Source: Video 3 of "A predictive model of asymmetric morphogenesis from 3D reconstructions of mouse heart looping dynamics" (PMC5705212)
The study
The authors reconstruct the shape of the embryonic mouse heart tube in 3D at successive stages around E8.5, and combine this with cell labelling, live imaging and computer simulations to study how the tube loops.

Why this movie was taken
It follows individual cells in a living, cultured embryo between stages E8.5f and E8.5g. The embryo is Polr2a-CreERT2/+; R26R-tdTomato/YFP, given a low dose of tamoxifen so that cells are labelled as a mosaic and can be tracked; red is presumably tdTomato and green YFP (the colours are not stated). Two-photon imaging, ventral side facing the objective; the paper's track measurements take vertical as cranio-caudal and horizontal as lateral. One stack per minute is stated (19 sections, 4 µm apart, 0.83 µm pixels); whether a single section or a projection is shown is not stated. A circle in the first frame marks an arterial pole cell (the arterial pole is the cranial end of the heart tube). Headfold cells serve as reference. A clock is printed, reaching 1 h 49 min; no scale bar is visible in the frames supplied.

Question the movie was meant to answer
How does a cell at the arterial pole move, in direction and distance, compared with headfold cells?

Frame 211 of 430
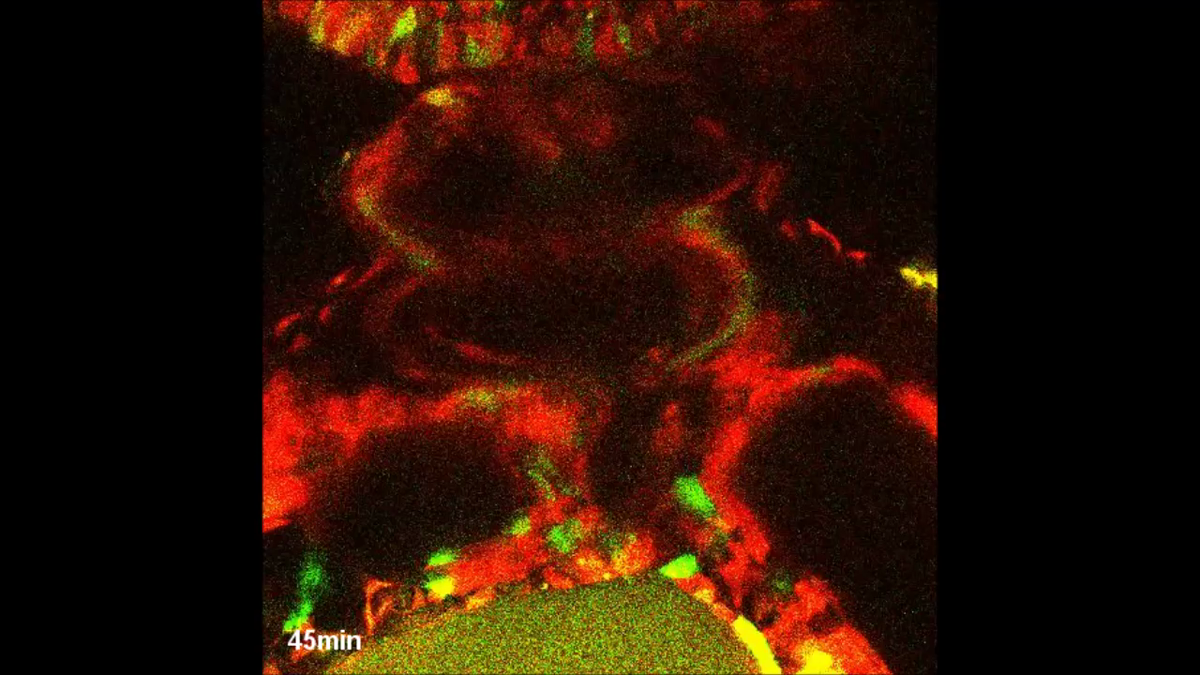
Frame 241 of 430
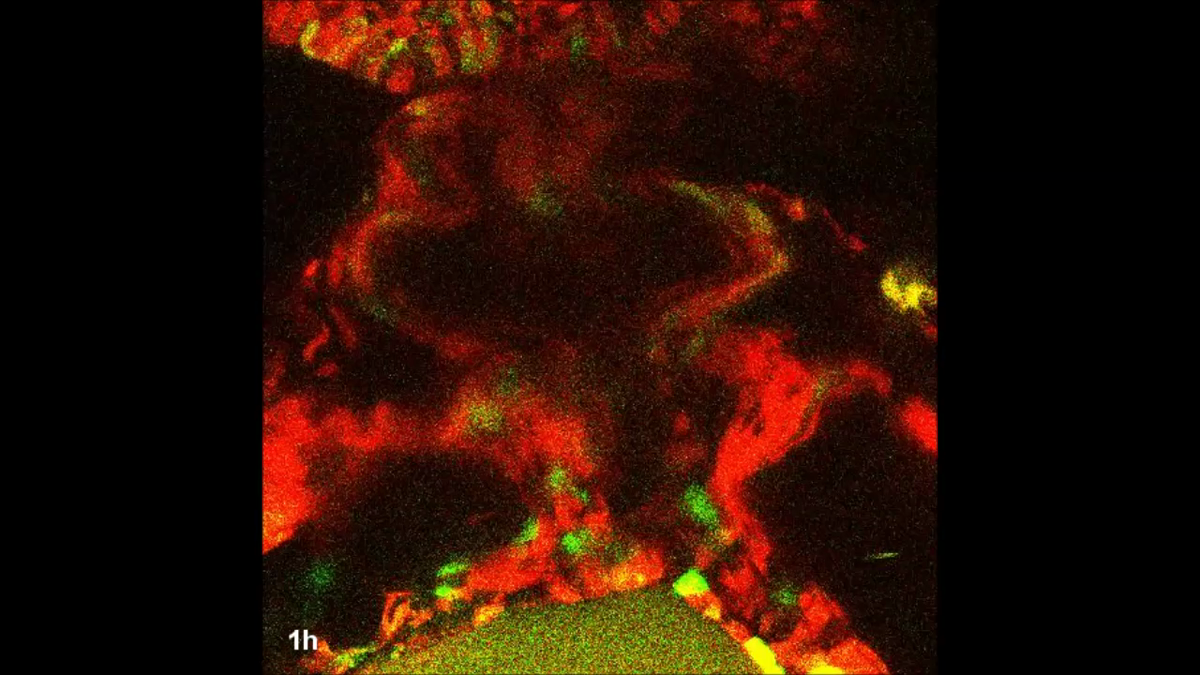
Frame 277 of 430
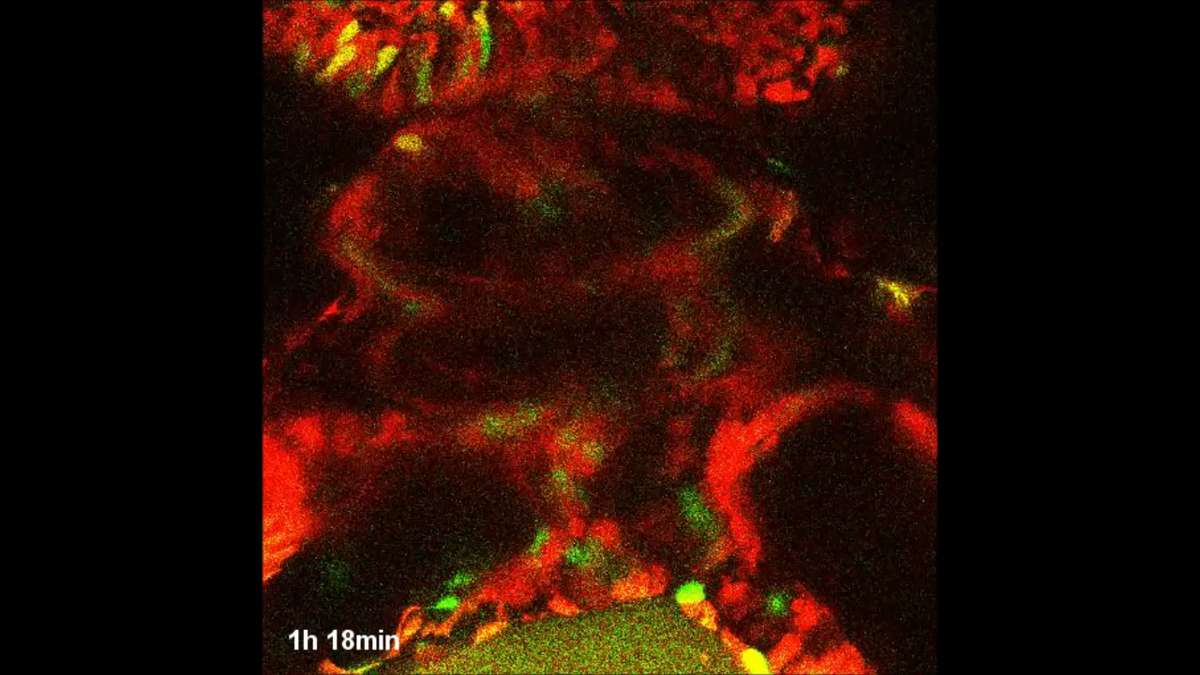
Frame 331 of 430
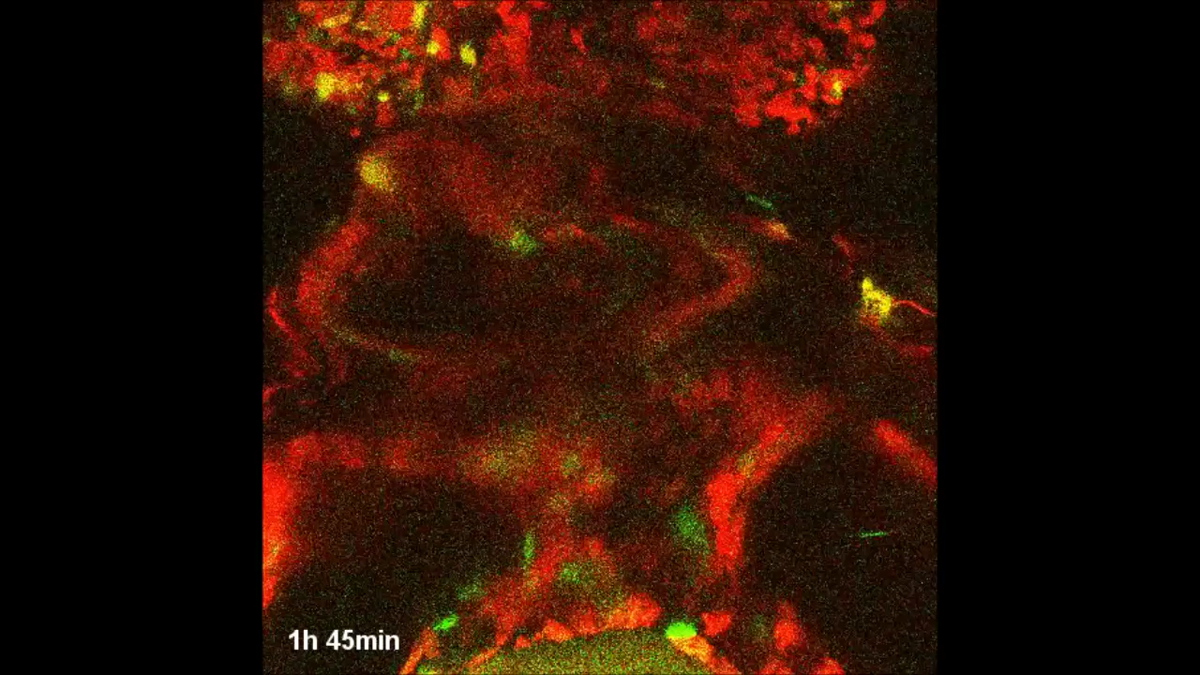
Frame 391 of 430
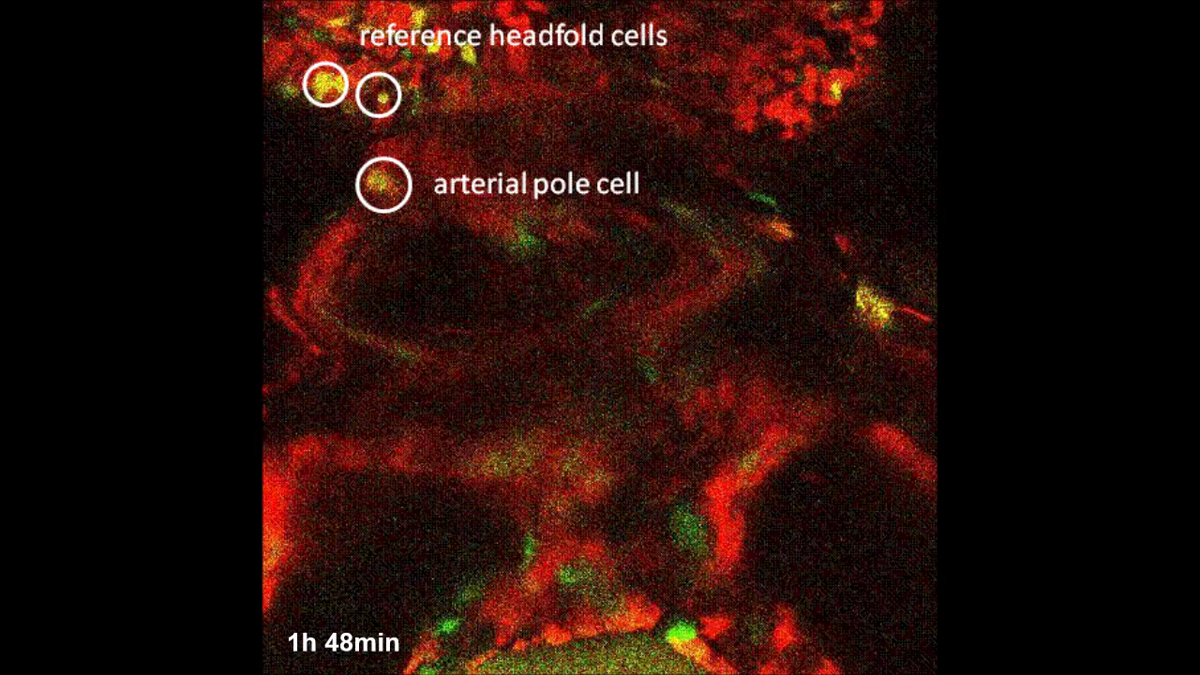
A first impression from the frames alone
Bright and faint states of the pole cell recur at about 3.6 min, so the beat may be regular and aliased by one-minute sampling. The notes treat the images as random beat phases. The times they record do not look random. The pole cell is bright at 65, 68, 72, 75, 83, 86, 90, 104, 105 and 108 min, and faint at 64, 66, 71, 76, 87, 91, 95, 100, 107 and 109 min. Folded at a period near 3.6 min, the two sets separate almost completely. A regular heartbeat sampled once a minute would give such a slow apparent rhythm, and its persistence would mean a very stable rate for about 45 min. A real minutes-scale oscillation, such as burst-like beating, would look the same. The period was chosen after seeing the times, so it needs an independent test. If real, the images could be sorted by beat phase and morphogenesis measured without the beat.

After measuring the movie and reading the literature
Cell flicker follows heartbeat; no 3.6-minute rhythm
A marked cell in one beating mouse embryo heart brightens and fades because each picture catches a different moment of the heartbeat, and when all pictures are measured, the proposed 3.6-minute rhythm is not shown.

The reader saw that the arterial pole cell is sometimes bright and sometimes faint, and proposed that these states recur every 3.6 min because a steady heartbeat is sampled once a minute. The states are real; the steady rhythm is not shown. All of this concerns one cell in one embryo. Line times, z position and a fast recording of the beat were unavailable, so the cause is partly inferred.

The movie holds 110 distinct images, one per printed minute. In all 20 images the reader named, contrast agrees with the label, without overlap. Frame brightness does not explain it.

The rhythm fails as stated. From 64 to 109 min no brightness peak exceeds shuffled data (p=0.61), nor in the first 64 images (p=0.74). The named images separate better at 2.245 min, and the 26 unnamed ones do not fit 3.6 min. Stable rhythms built from real frames were found every time, but a phase wandering by 0.2 cycle per minute was found only half the time or less. A stable rhythm is therefore unlikely; a loose one is not excluded.

What the flicker follows is the beat itself. Waists and bulges of the heart lie in level bands across both walls, and beat phase changes linearly down the image, about 4.3 beats per frame height. The natural reading is that the laser draws each image line by line while the heart beats. Phase from the right part of the heart, without the cell, predicts its brightness from 40 min on (R2=0.90); 64 of 70 images fall on the predicted side of the mean. The row correction that suits the cell best equals the heart's band spacing. Focus movement is the likely, untested, cause of the brightness change.

Some results do not fit neatly. Before 40 min phase explains only 26% of brightness, when brightness varies little, and none of the horizontal jitter. Yolk, a left headfold strip and a patch beside the pericardium follow phase weakly. Phase steps from minute to minute are not fully random: they lean to 0.29 cycle in the first hour, and this survives correction over lags and intervals (p=0.029), though it is absent after 64 min.

Images can thus be sorted by beat phase through their bands, not by the clock. Vertical jitter of about 7 um follows phase and probably accounts for much of the zigzag in the published track, small beside its 80 um displacement. The passages and figures read report no beat analysis; cardiac-phase gating and scan-warp correction are known.

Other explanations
1. Stable heartbeat aliased to 3.6 min. For: over all 110 images the phase shows R=0.26 near 3.6 min, local p=0.0025; at 64-109 min local p=0.04; first-hour one-minute steps average 0.29 cycle (R=0.30, p=0.003); the lag result survives correction for 4 lags x 3 intervals (p=0.029). Against: 3.6 min ties with 6.1 min and has global p=0.095; in the first hour it has p=0.31; at 64-109 min global p=0.45 and the one-minute step bias is gone (R=0.05, p=0.91); no chirp (p=0.58, 0.07, 0.49) or sliding window (p=0.09-0.25) is significant; stable injected rhythms are detected. Band spacing rises from 0.0181 to 0.0200 cycles/row between windows, which would sweep any alias if it is a rate change (not proven). Probability 0.08. 2. A weak, wandering preferred phase step in the first hour: supported by the corrected p=0.029, untested elsewhere; probability 0.2. 3. A real minutes-scale oscillation or burst beating: no support; brightness follows within-frame beat phase. Probability 0.02. 4. Laser, gain or bleaching flicker: no correlation with frame or headfold brightness. Below 0.01. 5. A physical contraction wave rather than scanning: bands run level over left wall, right wall and pericardium with one cycle in ~98 um, too short for conduction at ~1.4 Hz (inference). Probability 0.03. 6. Slow z drift may explain the dimmer baseline and larger contrast after ~40 min, not the minute-to-minute change (inference).

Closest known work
Nearest in principle: PMC6858381 (opened): each image of a beating zebrafish heart is assigned a cardiac phase for gating, with dedicated imaging. Left over here: phase is read from scan bands in ordinary ungated one-minute images of one mouse embryo. PMC6201912 (abstract only): motion during a raster frame warps the image and is corrected by strips; same artefact class, in retina. PMC5731822 (passages opened): same culture and two-photon system; arrows mark ventricle deformation due to heart beats; no phase analysis in passages read. PMC4285868 (passages opened): beat rate of cultured early mouse embryos from fast movies, rising over ~8 h then dropping; no aliasing test in passages read. PMC13391082 (passages opened): tissue deformation from live mouse heart movies; no beat-phase use in passages read.

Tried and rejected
Principal-component periodogram: one component peaks at 2.59 min above its shuffled 99% level, but the combined phase is not above chance (best 6.1 min, p=0.09). Folding the reader's lists: best 2.245 min, p=0.19. Chirped alias: p=0.58 all, 0.07 first 64 images, 0.49 later. Sliding windows of 8-24 min: p=0.09-0.25. Whole-frame brightness as cause: rejected. Band spacing at 88-109 min is unreliable (bootstrap sd 0.0034). Frame-to-frame spread of band spacing ~3%, partly measurement error (left/right r=0.59), so not used to claim rate variability. Control patches: background and yolk patches were not clean controls. Not possible here: exact line or section times, fast line scans, z position, second living embryo.

